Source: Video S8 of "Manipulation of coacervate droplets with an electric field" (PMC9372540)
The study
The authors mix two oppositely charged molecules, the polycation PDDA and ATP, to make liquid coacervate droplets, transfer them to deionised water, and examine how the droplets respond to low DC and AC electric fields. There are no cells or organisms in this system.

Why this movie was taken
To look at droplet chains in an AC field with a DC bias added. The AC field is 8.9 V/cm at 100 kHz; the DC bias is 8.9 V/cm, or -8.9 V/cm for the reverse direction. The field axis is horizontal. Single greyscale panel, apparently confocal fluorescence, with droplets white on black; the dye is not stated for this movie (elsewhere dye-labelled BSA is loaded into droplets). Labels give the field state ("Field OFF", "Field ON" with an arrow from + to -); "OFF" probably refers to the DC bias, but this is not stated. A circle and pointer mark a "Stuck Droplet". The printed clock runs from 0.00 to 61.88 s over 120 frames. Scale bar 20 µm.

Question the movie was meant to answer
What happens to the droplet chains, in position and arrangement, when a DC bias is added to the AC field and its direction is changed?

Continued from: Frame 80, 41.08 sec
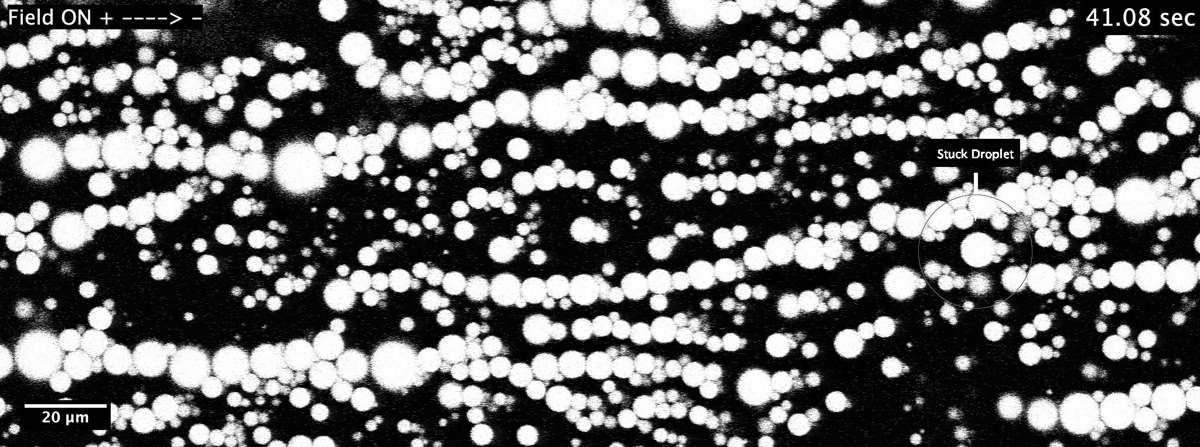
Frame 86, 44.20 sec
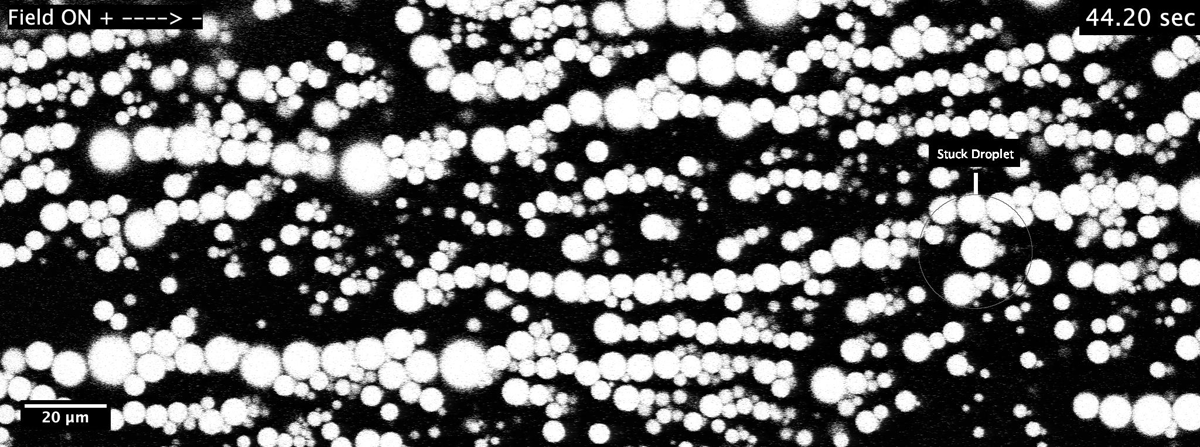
The reversed DC bias keeps the suspension at its plateau: chains, the very large droplet and free medium droplets move about 16–19 µm toward the negative electrode in 3.1 s, roughly 5.2–6 µm/s in even steps. The decline has therefore levelled off, as expected if ionic screening or the carrier flow has settled. The very large droplet keeps pace with the medium ones packed at its leading side, and their order barely changes.

At the anchored droplet, the dim follower lagging beneath it sharpens into a full, round droplet by about 42.1 s, then moves clear at about 4.5 µm/s. That supports the out-of-plane reading and again argues against fusion. Its row had pulled ahead, so a gap now separates them. The next large droplet closes on the same flank at about 4–5 µm/s, with small droplets crowded at its leading side, while the opposite chain arches past somewhat slower than the free drift. The anchor neither moves nor grows.

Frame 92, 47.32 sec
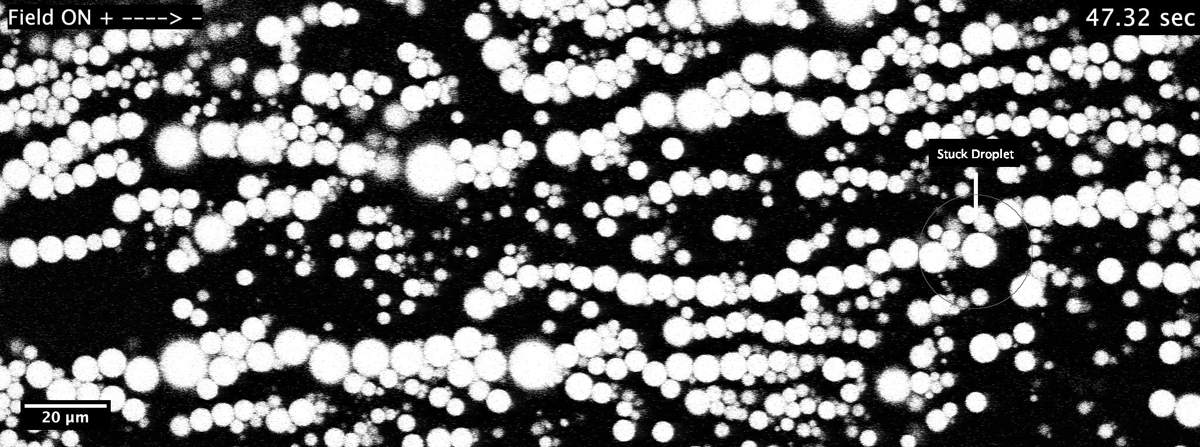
The reversed DC bias still holds the suspension at its drift plateau. Isolated droplets, large droplets and chains travel about 16–18 µm toward the negative electrode in 3.1 s, mostly 5.1–5.9 µm/s, with no further decline. The very large droplet and the packed medium droplets ahead of it advance nearly as one unit. Similar speeds put little shear on their contacts, and AC dipolar attraction probably keeps them assembled.

At the anchored droplet, the large droplet that was closing on one flank slips past at about 5 µm/s, then reaches nearly free drift as it clears, still round. The chain on the opposite flank pulls away downstream, trailing small droplets around the anchor. The next stretch of that chain comes in almost head-on at about 4.5 µm/s and crowds small droplets against the anchor's upstream face. This probably begins another local jam, since squeezed liquid and contact resist the approach. The anchor neither moves nor visibly grows, and no fusion is evident.

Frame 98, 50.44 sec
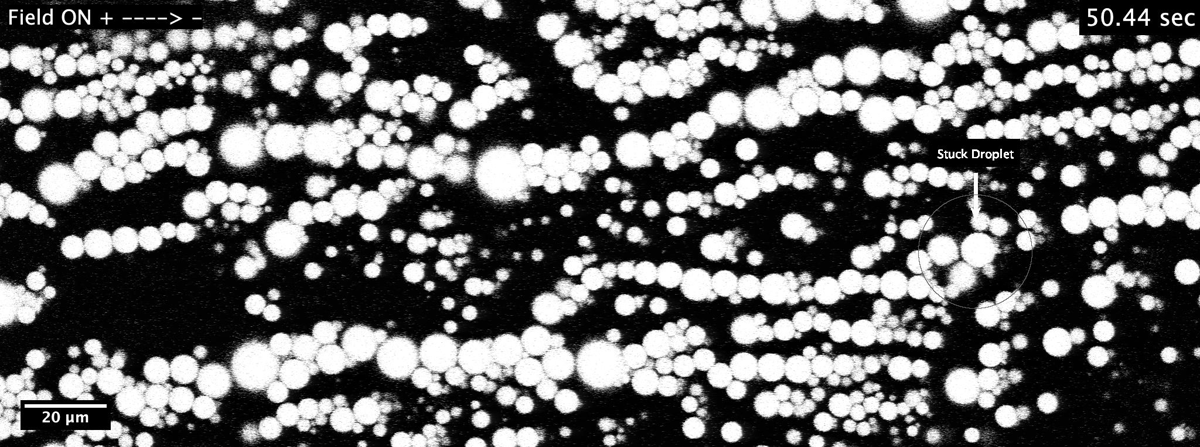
The reversed DC bias still holds the suspension at its plateau: large droplets, free medium ones and most chains move about 15–18 µm toward the negative electrode in 3.1 s, mostly 5–5.8 µm/s. The very large droplet keeps its packed medium neighbours in nearly the same order, so their matched transport and probable AC dipolar attraction still preserve chain structure.

The incoming chain now breaks up at the anchored droplet. Its leading large droplet is deflected toward one flank and blurs from about 48.9–49.4 s, remaining visible partly behind the anchor's edge. It is probably pushed out of the focal plane, as the anchor neither moves nor visibly grows. The next droplet takes its place after advancing only about 10 µm. The rest of the chain stays near the field axis and heads toward that flank at about 4.8–5 µm/s. The previously passed chain leaves at near-free drift, widening the downstream gap, while small droplets slip around the opposite flank.

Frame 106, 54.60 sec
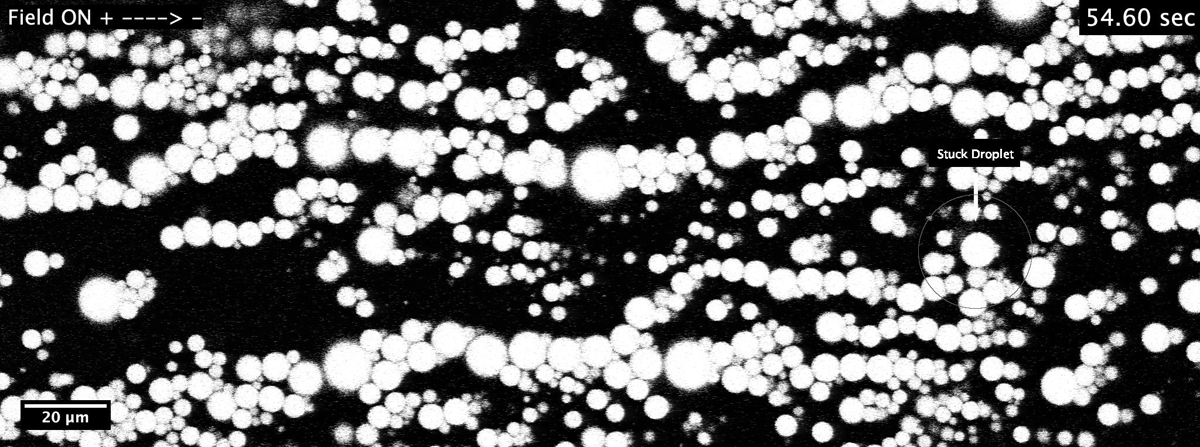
The reversed DC bias still carries the suspension at its plateau: the very large droplet, chains and free medium droplets move about 20–24 µm toward the negative electrode in 4.2 s, mostly 4.9–5.8 µm/s in even steps. The packed medium droplets ahead of the very large one hardly change order, as expected if equal speeds strain the contacts little while AC dipolar attraction holds them.

At the anchor, the large droplet that had blurred behind its edge returns to focus by about 52 s as a full, round droplet, then leaves on the downstream side. That confirms out-of-plane displacement rather than fusion. The droplet that replaced it upstream fades from about 52 s and is gone from focus by 54.6 s. The anchor neither moves nor visibly grows, so a similar escape is likely, although this droplet has not reappeared. The remaining chain slides along the same flank at about 4.7 µm/s, with smaller droplets bunched at its front, so some local resistance persists.

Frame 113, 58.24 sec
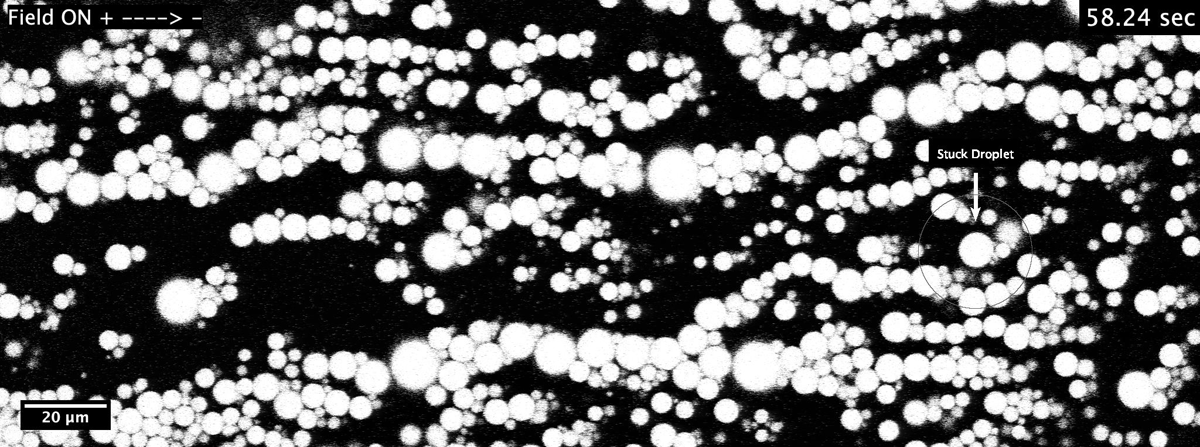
The reversed DC bias drives the suspension toward the negative electrode at its plateau, near 5.3 µm/s, until about 57.2 s; then the drift collapses to about 2 µm/s and almost to rest by 58.2 s. Droplets and chains cover about 16–19 µm in all. The arrest takes about a second and affects the whole field at once, unlike the slow earlier declines, so the driving bias was probably removed or strongly cut, although the label still shows it on. With so little inertia, droplets stop as soon as the push does.

Until then, compact clusters and pairs travel without changing arrangement, many with small droplets on the leading, negative-facing side of a larger one. Larger droplets moving marginally faster could sweep them up, with field-induced attraction then holding them.

At the anchor, a blurred droplet emerges on the downstream flank from about 57.2 s and brightens. It is probably the one that faded upstream, which would support out-of-plane passage over fusion. A medium droplet against the upstream side now dims in turn. The chain bends past the opposite flank, its leading droplets lagging, while the anchor neither moves nor visibly grows.

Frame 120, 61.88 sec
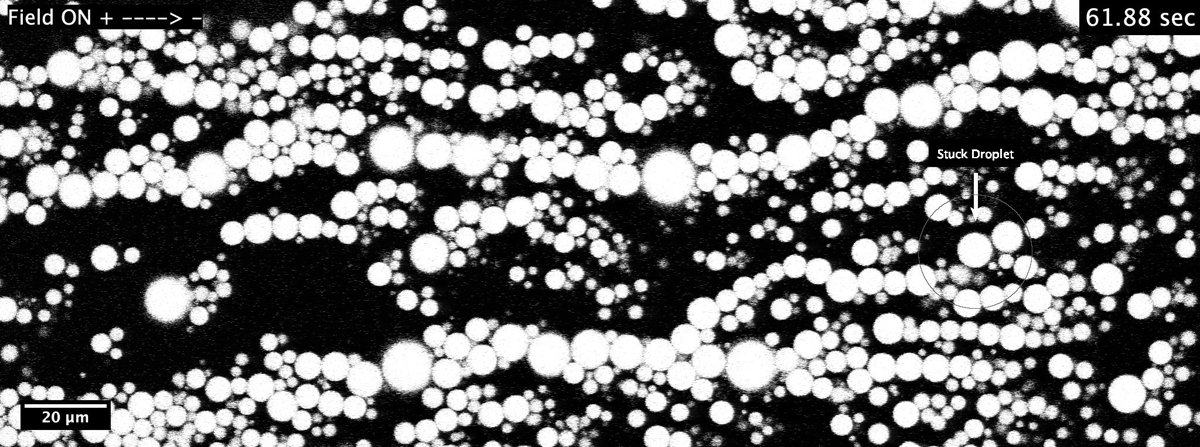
The suspension creeps back toward the positive electrode, although the label still shows the bias on. Droplets hardly move until 58.8 s, then retreat about 0.6–2.4 µm, typically 1.5 µm, by 61.9 s; the creep starts near 0.7 µm/s and fades to 0.4. This is much slower than the earlier reversal, so the bias was probably switched off rather than flipped; charge stored at the electrodes or relaxing chamber flow could drive the recoil and would die away like this.

The recoil grows with size: droplets above 7 µm retreat about 1.9 µm, those of 2–3.5 µm about 1.3–1.6 µm, and the few smallest that can be followed less than 0.5 µm. Size-dependent electrophoresis, as reported for PDDA/ATP droplets (PMC11053090), would do this; uniform carrier flow would not, unless droplets sit at different depths. Clusters on the negative-facing sides of larger droplets loosen, and the visible small droplets about double, as when the bias lapsed before, so these contacts are reversible. Long chains keep their order, but chain dispersal without any field is slow, so whether AC is still on cannot be told.

By about 59.3 s, the blurred droplet beside the anchor becomes sharp and round, supporting out-of-plane passage over fusion.

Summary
PDDA/ATP coacervate droplets are membrane-free liquid bodies. They form chains along the field axis, probably because AC-induced dipoles attract end to end, and they stay round and separate where they touch. At 0–3.6 s the chains hold their places, presumably under AC alone. The DC bias, coming on between 3.6 and 4.2 s, carries droplets of all sizes toward the negative electrode at nearly 7 µm/s, easing to about 5.5 µm/s by 12 s. This fits electrophoresis of positively charged droplets, though electroosmotic flow could contribute. When the bias reverses near 29 s, the drift turns within about a second, rises in two steps to about 8 µm/s by 31.7 s, and declines again to about 5.5 µm/s by 41 s. The similar decline both times suggests partial ionic screening or adjusting flow. Throughout, small droplets gather on the negative-facing side of larger ones while the bias acts and come loose when it lapses. The stuck droplet splits and diverts chains, and several droplets pass it out of focus and return round. The drift stops abruptly at 57–58 s, and the suspension then creeps back toward the positive electrode, probably because the bias was switched off.

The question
With the DC bias added, the chains migrate along the field toward the negative electrode, and reversing the bias reverses them. Most keep their alignment and droplet order, while some bundles regroup or loosen; chains at the stuck droplet bend, jam and split. The movie answers position and direction clearly: 0–6.76 s shows the onset, 19.24 s the first drift, 28.1–32.76 s the reversal and 47.32 s continued return. The near-fixed stuck droplet rules out stage drift. It answers arrangement partly: this run contains no AC-off or DC-only stretch. Companion recordings help: without a field, chains begin to spread within seconds and disperse over minutes, and isolated droplets in DC alone travel along the field. Electrophoresis and carrier flow are not separated.

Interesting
1. Droplets resist fusion even when jammed, and several that dimmed at the anchor reappeared round. An interfacial layer or surface charge may keep them apart, as compartments without membranes would need. I am fairly confident of the non-fusion, but not of its cause. Test with two dye-labelled populations, 3D imaging and added salt.

2. Isolated PDDA/ATP droplets are reported to move at speeds proportional to size (PMC11053090), and in the DC-only companion recording a large droplet goes over twice as fast as a small one. Here the forward drift differs by only about 5–20% from 1 to 13 µm, while the final recoil is more strongly graded with size. Coupling in a crowded, chained suspension, or carrier flow, could level the forward speeds. My confidence is high for the levelling, moderate for the recoil pattern and low for the cause. Test with neutral tracers, dilution and depth-resolved tracking.

3. From the first seconds of bias, small droplets collect on the negative-facing side of larger ones. They switch sides after reversal, and visible small droplets about double whenever the bias lapses. Faster large droplets may sweep them up, but small droplets also cling to that side of the immobile anchor, so a bias-dependent attraction or shelter in the lee probably helps. It is a possible route to reversible, controlled contact between protocells. My confidence is high for the pattern and low for the cause. Test by tracking pairs through repeated reversals, with and without AC.

